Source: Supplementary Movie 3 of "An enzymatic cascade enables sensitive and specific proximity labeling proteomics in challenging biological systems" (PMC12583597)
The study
The authors develop a proximity labeling method, iAPEX, in which a D-amino acid oxidase (DAAO) makes hydrogen peroxide from an added D-amino acid, and the peroxidase APEX2 uses it to attach biotin to nearby proteins. Much of the work targets the primary cilium of cultured cells.

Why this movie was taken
It is one of three movies examining intraflagellar transport (IFT), the movement of protein trains in the cilium; the others show untreated cells and cells given D-methionine alone. Live IMCD3 cells (mouse kidney epithelial line), serum-starved to induce cilia, were transiently transfected with IFT38-GFP-APEX2 and cilia-localized DAAO. Here they had been incubated for 30 min with biotin tyramide and 10 mM D-methionine. The single grey channel is GFP fluorescence, reporting IFT38; DAAO and biotin are not shown. Single panel, 63× objective, one image per second for 2 min, played at 20 frames per second; the printed clock runs 00:00 to 02:00 min. Scale bar 5 µm.

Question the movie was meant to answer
How does the IFT38 signal in the primary cilium behave over 2 min after the labeling reaction?

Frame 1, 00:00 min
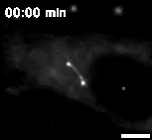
This IMCD3 cell has built a primary cilium about 4 µm long, a membrane-covered microtubule axoneme growing from a basal body, and IFT38-GFP-APEX2 is loaded along it. IFT38 belongs to the IFT-B complex. In other work, IFT-B and IFT-A assemble into trains at the ciliary base, kinesin-2 carries them to the tip, and there they are remodelled so that dynein-2 can bring them back. This traffic supplies tubulin and signalling proteins to an organelle that cannot make its own.

The cell has already had 30 min of D-methionine and biotin tyramide, so DAAO should have been making hydrogen peroxide inside the cilium and APEX2 turning biotin tyramide into reactive radicals. Peroxide or protein modification could plausibly harm motors or trains, and the movie tests whether transport survives.

At this moment IFT38 is concentrated at both ends of the cilium, as expected for pools at base and tip, with a weaker signal along the shaft and a small extra accumulation just inside one end, possibly a train near its turnaround or loading point. A dim cytoplasmic pool surrounds it. The cilium is therefore intact and still holds IFT38, but one frame cannot show whether trains move, or which end is the base.

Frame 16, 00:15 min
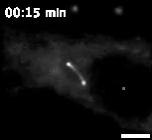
IFT38 is being redistributed inside a cilium whose length and end pools hold steady, which suggests that transport is still running after the labeling reaction. The accumulation about 0.9 µm inside the end nearer the cell edge is separate at 2 s, blurs into its pool around 5 s, then stands out again at the same place from about 9 to 14 s. It therefore looks more like a recurring loading or turnaround site than one train that left.

Near the opposite end, another accumulation lies about 1 µm inside the farther pool from 5 to 9 s. By 11 to 13 s it is only about 0.5 µm away and merging, as a train arriving at that pool would do. Fresh signal then appears 1.3 to 1.4 µm inside the same pool at 13 to 15 s, while the shoulder beside the pool lengthens.

In IMCD3 cells, tagged IFT proteins move at about 0.4 to 0.45 µm/s in both directions [PMC4171540], so a train could cross this 4 µm axoneme in roughly 10 s. The half-micrometre approach, made in 2 to 4 s, is a little slower than that, but it rests on few positions and small focus changes could contribute. Both end pools persist without obvious growth, so there is no sign here of trains jamming at base or tip.

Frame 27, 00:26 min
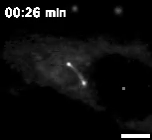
IFT38 keeps gathering into small accumulations along the axoneme and clearing from them, which strengthens the case that trains still run after the labeling reaction. By 16 s the signal that lay about 1.3 µm inside the farther pool has gone, while an accumulation strengthens about 0.7 µm inside it. That one holds its place from 16 to 20 s and is no longer distinct at 22 s. A train that moved toward the pool, stopped just short of it and then joined it would look like this; about 0.5 µm in a second or two is close to reported IMCD3 rates. The shoulder beside the pool was lengthening too, so material leaving the pool is also possible.

At 24 s another accumulation sits about 0.9 µm short of the pool nearer the cell edge and fades by 26 s. No accumulation is visible on the middle of the shaft from 21 to 23 s, and this is the site where one stood at 0 to 2 s and again at 9 to 14 s. A separate local event there is therefore more likely than one train crossing 2.5 µm in 3 to 4 s.

The end pools and the cilium's length hold steady, so whatever arrives at each end is probably balanced by departures or by exchange with the cytoplasm. Which end is the base remains unclear.

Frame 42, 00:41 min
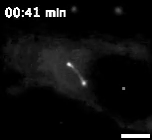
The axoneme holds IFT38 near the pool by the cell edge for most of this interval and then loses it. From 27 to 39 s a faint accumulation keeps reappearing there, about 1 µm inside the pool at 27 to 29 s, about 1.2 µm inside at 30 to 33 s, and back near 1 µm at 34 to 39 s. These small back-and-forth shifts are far slower than a running train, so they probably reflect trains being assembled or remodelled near that end, or several arriving and leaving unresolved.

By 41 s that stretch has become clearly dimmer and the accumulation is gone. The shaft beside the farther pool, which thinned at 34 to 36 s, has filled again, and a faint fullness begins to show near the middle of the axoneme. Material released from the site beside the nearer-edge pool could be moving inward, but I cannot follow it across the gap, so direction stays open.

Both end pools and the cilium's length hold steady, so there is still no sign of trains jamming at either end after the labeling reaction.

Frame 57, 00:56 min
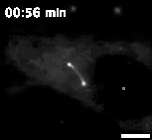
The axoneme holds a discrete accumulation of IFT38 almost exactly halfway along its length. It stands out from 42 s, is clearest around 46 to 49 s, and is still separate until about 54 or 55 s. Over those 13 s it shifts only about 0.1 µm toward the pool nearer the cell edge. At the 0.4 to 0.45 µm/s reported for IMCD3 cells, a running train would have travelled the whole cilium in that time, so this is probably a paused train or several held together. Free diffusion would be expected to spread such a spot, so IFT38 here is probably attached to the axoneme or to a stalled motor assembly.

The stretch toward the nearer-edge pool, which dimmed at 41 s, stays dim until about 55 s. Beside the farther pool a shoulder about 0.7 µm inside becomes visible at 51 to 55 s. By 56 s the central accumulation has nearly merged into a smooth shaft.

The pause is not seen to start or end with a measurable run, so this interval gives no speed. Cilium length and both end pools still hold steady, so the hold is local rather than a block of the whole cilium.

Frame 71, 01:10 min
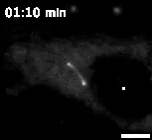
The IFT38 that was held halfway along the axoneme may now be moving on, though only faintly. At 58 s a small accumulation stands about 0.5 µm closer to the pool nearer the cell edge than the earlier one did at 55 s, and a weak fullness remains 0.5 to 0.8 µm beyond the earlier site from 63 to 67 s. A paused train that restarted, ran briefly at about 0.2 µm/s and slowed again would look like this, but the feature is distinct in only one frame. The shoulder beside the farther pool, still present at 58 s, merges into a smooth taper by 61 to 63 s. Its IFT38 probably moved into the shaft or joined the pool, but neither route is resolved.

At 69 s both end pools dim within one second and stay dimmer at 70 s, while the shaft keeps its level. A fixed detector spot outside the cilium brightens in the same frame, so this is the display being rescaled as GFP fades, and I would not read it as IFT38 loss. The order within a frame is still informative: the farther pool, the brighter of the two around 30 to 40 s, is now the dimmer one, so its share of ciliary IFT38 has probably fallen.

The cilium keeps its length of about 4 µm and both pools, so neither collapse nor progressive jamming is evident.

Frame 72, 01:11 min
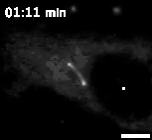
The cilium does not visibly change its IFT38 distribution in this one second beyond normal frame-to-frame variation. Both end pools stay in place, cilium length holds at about 4 µm, and IFT38 still runs continuously between them. Beside the pool that had the shoulder, the shaft is slightly uneven at 70 s and smoother at 71 s. A train moving at typical mammalian IFT rates would cover only a few tenths of a micrometre in this time, close to the resolution limit, so I would not count this as a transport event.

The end pools are about as bright as at 70 s, so the dimming has neither deepened nor clearly reversed, and loss of IFT38 remains unsupported. The cytoplasmic pool looks patchier near the cilium, but so broad a change in one second is more likely noise or video compression than IFT38 leaving the cilium.

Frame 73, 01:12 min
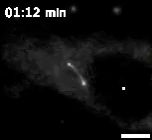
The cilium holds its IFT38 distribution nearly steady over this second, so no transport event can be claimed. Both end pools stay in place about 4 µm apart, and IFT38 still links them along the axoneme. The mid-shaft looks slightly thinner and dimmer at 72 s, leaving a short stretch of stronger signal within about 1 µm of the pool farther from the nearby cell edge. This could be a train beginning to stand out from overlapping traffic, but the difference is about as large as ordinary frame-to-frame variation and would need to shift position in later frames to count.

The cytoplasmic patches seen beside the cilium at 71 s have gone and the pool there is smoother. Such a broad reversal within a second supports the earlier reading of noise or compression rather than IFT38 leaving the cilium. Neither pool shows the growth expected if trains were jamming.

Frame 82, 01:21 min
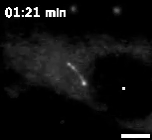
The axoneme is again gathering IFT38 into a discrete accumulation, the clearest since the one held at mid-shaft from 42 to 55 s. It begins at 74 to 77 s as a shoulder about 0.75 µm inside the pool farther from the nearby cell edge. By 79 s it stands apart, and at 80 to 81 s it lies about 0.9 µm inside that pool with a dimmer gap between them.

The accumulation has therefore moved only 0.1 to 0.2 µm away from the pool in about 5 s, some ten times slower than a running IFT train. Over the same seconds the farther pool dims relative to the opposite one, so the pool may be supplying the accumulation. Trains leaving the pool and being held just inside it would explain both changes; a train arriving from the shaft and stopping there fits the shift away from the pool less well.

Cilium length holds and both end pools persist, so IFT38 is still being rearranged without visible jamming of the whole cilium.

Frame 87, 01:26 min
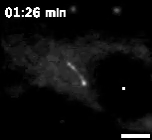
The accumulation of IFT38 about 0.9 µm inside the pool farther from the nearby cell edge holds its place rather than travelling. It is still there from 81 to 86 s, with any shift close to the resolution limit, while the dim gap separating it from the pool partly fills in by 86 s. A train running at typical IMCD3 rates would have covered about 2 µm in these 5 s, so this one has probably paused, or it marks a site where trains passing through are held briefly or exchange IFT38.

In the companion movie of an untreated cell, an accumulation also holds its place for about 8 s before creeping on. One stationary accumulation therefore does not show that labeling has damaged transport, but this interval adds no support for continued movement either. The mid-shaft stays thin and dim, and both end pools and cilium length hold, without the growth expected from wider jamming.

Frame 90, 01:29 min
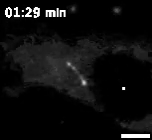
The accumulation inside the pool farther from the nearby cell edge is creeping along the axoneme, away from that pool. From 86 to 89 s its distance from the pool grows from about 0.9 to nearly 1.1 µm, so it advances at only about 0.05 µm/s, far below a running train. The dim gap that had partly filled by 86 s is distinct again at 87 to 89 s, so that filling was not the accumulation merging back into the pool.

Its prominence over the neighbouring shaft is about the same at 89 s as at 86 s, so it is not visibly shedding IFT38. Trains held by many weakly attached motors, or pulled both ways by kinesin-2 and dynein-2, could creep like this, though the movie shows neither motor. Similar slow movement of accumulations, at roughly 0.06 µm/s, also occurs in the untreated companion movie, so it need not be an effect of labeling.

Both end pools and cilium length hold, so any stalling looks local.

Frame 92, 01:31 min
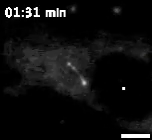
The accumulation about 1.1 µm inside the pool farther from the nearby cell edge stays held on the axoneme, and its slow creep does not measurably continue from 89 to 91 s. It remains distinct, so a long-paused train or a holding site still fits better than a train that is dissolving.

Elsewhere on the shaft, IFT38 may be shifting toward the opposite pool. A faint fullness about 1 µm inside that pool at 89 s becomes a smooth taper into it by 91 s, while the mid-shaft falls to its dimmest of the movie. A train leaving the mid-shaft and arriving there would look like this, and would mean that the stalled material does not block the whole axoneme. No moving accumulation is seen, however, so this is only a hint of movement. Both end pools and cilium length hold.

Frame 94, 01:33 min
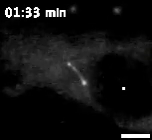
The IFT38 accumulation about 1.1 µm inside the pool farther from the nearby cell edge is still held at 93 s, now standing out less because the shaft around it has filled in. The mid-shaft, at its dimmest up to 92 s, regains signal at 93 s toward the opposite pool. Other trains entering the mid-shaft would do this, and so would part of the held material moving on; the accumulation itself loses little signal, so entry of other IFT38 is at least as likely.

No train is seen crossing, so direction and speed stay open. The cytoplasmic signal is also redrawn across the whole cell at 93 s, so part of this sudden filling may come from video compression.

Both end pools and the 4 µm cilium persist, without signs of spreading jamming.

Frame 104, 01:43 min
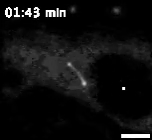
The axoneme slowly clears the IFT38 held about 1.1 µm inside the pool farther from the nearby cell edge. The accumulation is still separate at 97 s, weaker from 98 to 101 s, and gone as a distinct feature by 102 to 103 s. Between 98 and 100 s the shaft just beyond it, toward the middle, brightens, so the held material probably spread or crept inward rather than leaving in one run. A hold of more than 20 s that ends by fading favours a long pause or temporary holding site over permanently stuck trains.

By 102 to 103 s the shaft beside that pool is thinner, and a faint accumulation lies about 1.5 µm short of the opposite pool. It is too far from the former site to be the same material a second later, so it is probably other traffic; its direction is not resolved.

Both end pools and the 4 µm length persist. Local release without growth at either end argues against progressive jamming after labeling, but does not directly show motor-driven movement.

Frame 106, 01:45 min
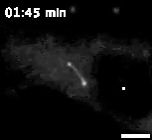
The axoneme's IFT38 evens out over these 2 s. The extra signal in the half toward the pool nearer the cell edge, noted at 103 s, is still present at 104 s, but by 105 s the mid-shaft is thinner and only a short taper remains beside that pool. Trains reaching the pool and merging with it would leave this pattern, and at typical mammalian IFT rates they could cover the 0.5 to 1 µm involved in the time available. The pool does not measurably gain signal, however, and no accumulation is seen moving, so the change is only slightly larger than frame-to-frame variation and its direction stays open.

Nothing has re-formed as a distinct accumulation at the former holding site near the opposite pool, which supports a temporary pause there. The cytoplasmic pool is redrawn each second by compression and does not report IFT38 exchange. Both end pools and the 4 µm length persist.

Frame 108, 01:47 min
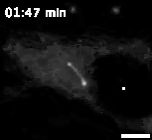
The cilium keeps its IFT38 distribution essentially unchanged over these 2 s, so no train can be said to have moved. IFT38 still runs continuously between the two end pools. At 107 s the shaft beside the pool farther from the nearby cell edge looks slightly fuller than at 105 and 106 s, while that pool looks marginally dimmer. IFT38 passing from the pool into the shaft could produce this, but the difference is no larger than ordinary frame-to-frame variation and no separate accumulation has formed.

The axoneme also looks a little straighter at 107 s, with both ends fixed. A small passive flex is possible, but the shift is near the resolution limit, and a redrawn compressed image would look the same.

The former holding site stays clear of any lasting accumulation, now about 5 s after it emptied, which fits a temporary hold. Neither pool grows, so jamming remains unsupported.

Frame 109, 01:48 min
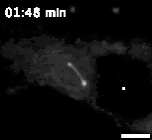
The cilium shows no clear transport event in this second. IFT38 still joins the two end pools along the axoneme, and both pools stay in place about 4 µm apart. The pool farther from the nearby cell edge now looks slightly drawn out into the first 0.5 µm or so of shaft, while the shaft beyond the middle, toward the opposite pool, looks a little thinner and dimmer. A train leaving the first pool or arriving at it could produce that shape, and it would extend the slight fullness seen there at 107 s. No separate accumulation has formed, however, and the difference is within ordinary frame-to-frame variation, so it needs to move in later frames to count.

The slight straightening at 107 s has not persisted clearly, so I would not read it as the axoneme flexing. The cytoplasmic IFT38 pool changes texture and outline across the whole cell at once, which is compression rather than protein movement. Neither end pool grows, so jamming remains unsupported.

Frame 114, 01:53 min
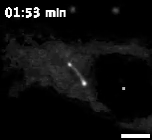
The cilium shows two small IFT38 features in this interval, neither of which travels. A faint accumulation lies just past the middle of the axoneme, about 2.2 µm inside the farther pool, at 109 s and again from 111 to 113 s, most clearly at 112 s. Its position does not change measurably, so it looks like another brief hold of trains rather than a run. Beside the pool nearer the cell edge, a shoulder lies within about 1 µm at 110 s and shades into that pool over 111 to 113 s. A train merging there would look like this, but direction is unresolved. The drawn-out signal at the farther pool at 108 s is compact again by 109 s, so it did not develop into a visible departing train.

Both end pools look brighter from 112 s, but the fixed detector spot dims at the same moment, so this is display rescaling, the reverse of the step at 69 s, and not IFT38 piling up at base and tip. Cilium length holds at about 4 µm.

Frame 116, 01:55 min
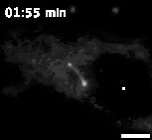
The cilium shows no resolvable transport over these 2 s. Both end pools are still bright at 113 and 114 s and dim together at 115 s, while the fixed detector spot brightens again, so the rise and fall reflect display rescaling and say nothing about IFT38 jamming or leaving. Within each frame the pool nearer the cell edge remains the brighter of the two by a similar margin, so the balance between the ends has not changed.

The axoneme looks slightly uneven around its middle at 114 s and smoother at 115 s. A small train could do this, but it cannot be followed and is within frame-to-frame variation. The taper into the pool nearer the cell edge persists, so IFT38 remains somewhat enriched on that part of the shaft, and cilium length holds at about 4 µm.

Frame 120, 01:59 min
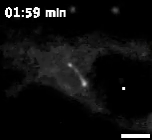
The axoneme is still rearranging IFT38 at the end of the 2 min, though only faintly. From 115 to 117 s the shaft signal is continuous. By 118 to 119 s a small accumulation shows about 1.5 µm inside the pool farther from the nearby cell edge, and by 119 s the taper into the opposite pool looks longer and fuller. The accumulation lies about 0.4 µm beyond the former holding site, so it is not clearly the same place, and it shows no measurable travel.

The fuller taper could be trains arriving at that pool or leaving it.

Taken together, the cilium has kept its 4 µm length and both IFT38 pools, and accumulations have repeatedly formed, held for seconds and dispersed. That argues against global arrest or collapse after labeling and is compatible with continuing IFT. The untreated companion movie shows holds like these, but also an accumulation moving about 2.3 µm at about 0.25 µm/s. No such run can be followed here, where the shaft signal is much weaker, so this movie alone does not establish normal speed or direction.

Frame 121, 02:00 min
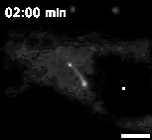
The cilium ends the movie with its IFT38 distribution essentially unchanged, and no train can be followed in this last second. The small accumulation at 118 to 119 s, about 1.5 µm inside the pool farther from the nearby cell edge, has largely smoothed out by 120 s, so it gives no evidence of a new lasting hold. The taper into the opposite pool also looks a little shorter and thinner. A train merging into that pool could do this, but the difference is within frame-to-frame variation.

The farther pool looks more compact and is closer in brightness to the opposite pool than in the preceding frames, but one frame is too little to show that IFT38 has returned to it. The cytoplasmic pool is redrawn across the whole cell at once, which is compression rather than IFT38 exchange.

The axoneme still spans about 4 µm between two persistent pools, so the earlier conclusion stands: no global arrest or collapse, and redistribution compatible with continuing IFT, whose speed and direction remain unmeasured here.

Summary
Intraflagellar transport supplies the cilium: in other work, kinesin-2 carries IFT-B/IFT-A trains to the tip, where they are remodelled, and dynein-2 returns them. In this IMCD3 cell, 30 min after D-methionine and biotin tyramide were added, IFT38 (an IFT-B subunit) occupies two end pools and the axoneme between them. Small accumulations form, hold for seconds and disperse. One keeps recurring about 1 µm inside the pool nearer the cell edge up to 39 s. Near the farther pool, one lies about 1 µm away at 5–9 s and merges by 11–13 s, and another is held 0.7 µm away at 16–20 s. One stays halfway along the axoneme from 42 to 55 s. The longest-lived appears about 0.75 µm inside the farther pool at 74 s, creeps to about 1.1 µm by 90 s and fades by 102–103 s. The last 20 s show only faint, stationary features. The cilium stays about 4 µm long. The steps in pool brightness at 69 and 112–115 s come from display rescaling, because a fixed detector spot changes the opposite way; they are not IFT38 loss or gain.

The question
Partly. After labeling, IFT38 stays in the cilium at both ends and along the shaft, and its distribution keeps changing over 2 min. The accumulations at 5–20, 42–55 and 74–102 s form and clear without either pool visibly jamming. This argues against complete arrest, collapse or progressive jamming, and is compatible with continuing IFT. It does not establish normal transport. Most accumulations here pause or creep at a few hundredths of a micrometre per second or less; the short shifts near the farther pool at 5–16 s and the possible step at 55–58 s are the only hints of faster movement. In the companion movies, an untreated cell shows a run of about 2.3 µm at about 0.25 µm/s (60–69 s), and a cell given D-methionine alone shows a run at about 0.2 µm/s (16–24 s); reported IMCD3 rates are about 0.4–0.45 µm/s [PMC4171540]. No such run can be followed here. Each condition is one cell and the shaft signal is much weaker in this one, so small fast trains could be missed. Kymographs from original data on many cilia are needed to compare speed, frequency and direction.

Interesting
The axoneme holds IFT38 at mid-shaft (42–55 s) and near the farther pool (74–102 s). These could be paused trains or exchange sites. Confidence is fairly high that both holds occurred and low that labeling caused them, because the untreated and D-methionine-only cells also show accumulations that hold for about 8 s, and the untreated cell shows slow creep. Pause lengths could be compared across many cilia, using unprocessed data.

The balance between the end pools reverses: the farther pool is the brighter one around 27–41 s, the two are about equal at 57–68 s, and the nearer-edge pool is brighter from 69 s on. The farther pool is relatively weakest while the long-lived accumulation stands beside it, so it may have supplied that material. Confidence is good for the order and low for its size, because the display is rescaled, and low for the cause; tilt or focus could contribute. Unprocessed intensities and photobleaching of each pool would help.

The nearer-edge pool also lies beside a large dark oval, probably the nucleus, so that end might be the base. Confidence is low. A basal-body marker would settle it and give the slow creep, which runs toward that pool, a direction.

